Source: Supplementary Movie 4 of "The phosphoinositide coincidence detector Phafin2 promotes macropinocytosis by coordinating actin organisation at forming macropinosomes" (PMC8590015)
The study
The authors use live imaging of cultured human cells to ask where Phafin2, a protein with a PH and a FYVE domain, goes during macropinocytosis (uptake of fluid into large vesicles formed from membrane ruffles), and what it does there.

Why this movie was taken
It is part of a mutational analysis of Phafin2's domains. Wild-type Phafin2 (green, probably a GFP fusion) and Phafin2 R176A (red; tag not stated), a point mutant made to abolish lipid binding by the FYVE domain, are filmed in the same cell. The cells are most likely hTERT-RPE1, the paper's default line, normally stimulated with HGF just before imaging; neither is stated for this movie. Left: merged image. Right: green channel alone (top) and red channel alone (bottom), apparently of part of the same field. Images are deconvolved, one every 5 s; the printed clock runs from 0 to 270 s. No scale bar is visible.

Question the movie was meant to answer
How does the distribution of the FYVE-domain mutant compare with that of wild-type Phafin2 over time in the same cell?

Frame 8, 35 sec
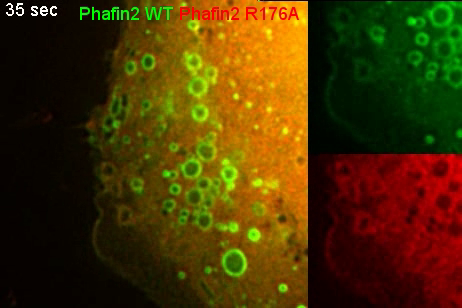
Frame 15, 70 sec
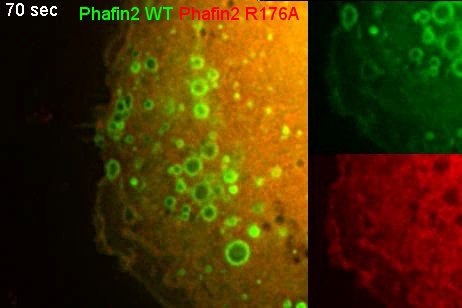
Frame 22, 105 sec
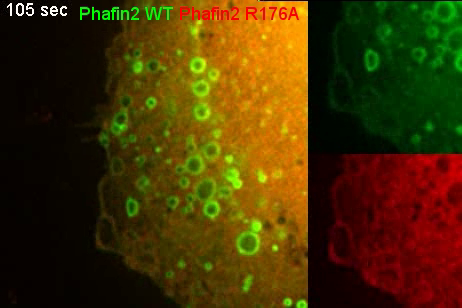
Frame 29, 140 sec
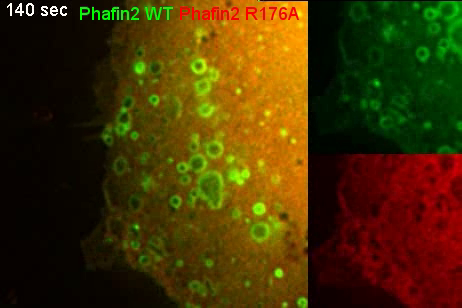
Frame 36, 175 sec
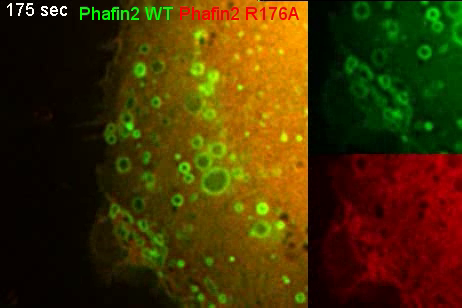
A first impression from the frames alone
R176A marks ruffles and the inter-vesicle patch at least as clearly as wild type: cytosol, or leftover PH-domain/actin binding?. Frames: R176A joins no vesicle coat, yet it outlines ridges and folds sharply. At 185-205 s the ridges look weighted toward the mutant, while wild type follows them weakly, and a mutant-rich patch sits between wild-type-outlined lumens. Established: R176A keeps its PH domain, and the paper reports that Phafin2 binds actin through the PH domain. Inference: besides thicker cytosol, the mutant could be retained weakly on ruffle actin, while wild type is drawn to nearby membranes. The notes chose cytosol, but the movie has no volume control. If the mutant-to-wild-type ratio is truly higher in ruffles, volume alone cannot explain it.

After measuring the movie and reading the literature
Mutant Phafin2 outlines ruffles; cause unresolved
In one cell, a Phafin2 mutant that has lost its main membrane anchor still outlines ruffles at the cell edge, but across 151 ruffle segments it is on average only about 3% stronger relative to normal Phafin2 than in flat cytoplasm, and the movie lacks the control needed to say whether thick cytoplasm or weak binding causes it.

The question was whether Phafin2 R176A, which has lost lipid binding by its FYVE domain, is merely cytosolic in ruffles or is held there by its PH domain, which binds actin in vitro. The test that would settle it, an inert volume marker in the same cell, is absent. Wild type carries the same PH domain and cannot replace that marker.

The outline is real. In this one cell the mutant coats no vesicle, yet draws crisp lines along ruffles and folds, and wild type draws the same lines. Two things make the mutant look stronger. Its panel is shown about 1.56 times brighter than red in the merge, and picking features by redness favours red (1.40, against 0.96 when picked by green).

Chosen on the combined signal, ridges have the same mutant/wild-type ratio as flat lamella: 0.996 over 55 frames, with an artificial 20% excess recovered. Of 151 margin segments, 32 exceed 1.2 and 24 fall below 0.9; the median is 1.03. Lifeact against Phafin2 in Movie 15 gives 2.03.

Several measurements lean the other way. The 9 brightest segments have a median of 1.12 (1.02-1.15). In 13 of 15 hand-placed profiles the ridge stands out more in red. One ridge at 50-60 s reaches 1.26-1.35 in three frames; two of these exceed the matching null of 0.87-1.27. Within the panel, flat cytosol hardly changes its ratio with brightness, so brightness alone does not explain that ridge. The patch among newborn vesicles, 1.10-1.22 at 150-180 s, stays inside its null.

These excesses are small and brief. The 50-60 s ridge drops below 1 as it fades, channel offsets exceed 0.6 px in 5 of 24 measurements, and thick cell-body cytosol in the merge is as red-weighted as the ridge (1.71 against 1.66). Optics or timing may cause them; that is inference.

The paper reports complete loss of membrane association, a cytosolic single PH domain, and a cytosolic R176A even without the inhibitory C-terminus. It shows F-actin binding by full-length protein and PH domain, but I found no actin test of R176A and no ruffle ratio. R53C in Movie 3 also outlines ruffles, with a ratio too background-dependent to use.

Verdict: ruffle outline confirmed, general mutant excess not found, a slight excess in bright ridges unexplained. Thick cytosol is the likeliest cause (about 70%); weak actin retention is neither shown nor excluded.

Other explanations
1. Weak PH-domain retention on ruffle actin, mutant-specific or shared with WT (about 15%). For: full-length Phafin2 and the PH domain co-sediment with F-actin (about 0.50 and 0.42 against 0.22 for MBP, read from Fig. 7d); small bright-ridge excess. Against: isolated PH and R176A-deltaC are reported as cytosolic; WT rises 1.24x in Movie 15 ridges where Lifeact rises 2.47x. R53C also outlines ruffles, but its F-actin binding was not reported in what I read, so this does not decide.
2. Residual PH binding to PtdIns4P at the plasma membrane (about 5%). For: R176A floats with PtdIns4P liposomes and 2xPH labels the plasma membrane. Against: single PH is cytosolic.
3. Optical or processing differences as the cause of the small local excess (about 50% as a contributor). For: separate channels, deconvolution, offsets up to 1.5 px and a shallow time-correlation peak near +0.2 frame, excess reversing as the 50-60 s ridge fades. Against: lag alone fails, because WT never reaches the predicted level.
4. WT drawn to nearby membranes, lowering local green (about 10% as a contributor to the patch). For: patch lies among coated vesicles. Against: free protein should refill quickly (inference).

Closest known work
PMC8590015 (opened): nearest. Same movie and same reading, R176A cytosolic; PH binds F-actin in vitro. Left over: the ruffle outline itself and a small unexplained excess in bright ridges of one cell.
PMC8325962 (opened, keyword passages only): PH domain needed for JIP4 interaction, FYVE for early macropinosomes; no mutant ruffle analysis in the passages found.
PMC9324892, PMC10178739 and PMC8355319 (not opened, search openings only): polyD autoinhibition of the PH domain, Phafin review, light-sheet ruffle imaging.
That soluble protein looks brighter in thick ruffles is established knowledge; two searches did not find a direct methods paper.

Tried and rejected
A general mutant-specific excess was not found (0.996 over 55 frames; median 1.03 over 151 segments). Channel lag alone fails. My first statement that all local exceptions lie within the null was wrong for two frames of the 50-60 s ridge and is corrected. Merge ratios for patch (0.49) and ridges (0.85) were discarded because bright WT vesicles were included. An interior ridge comparison yielded only 2 segments and is unusable. Movie 3 ratios depend too much on background.

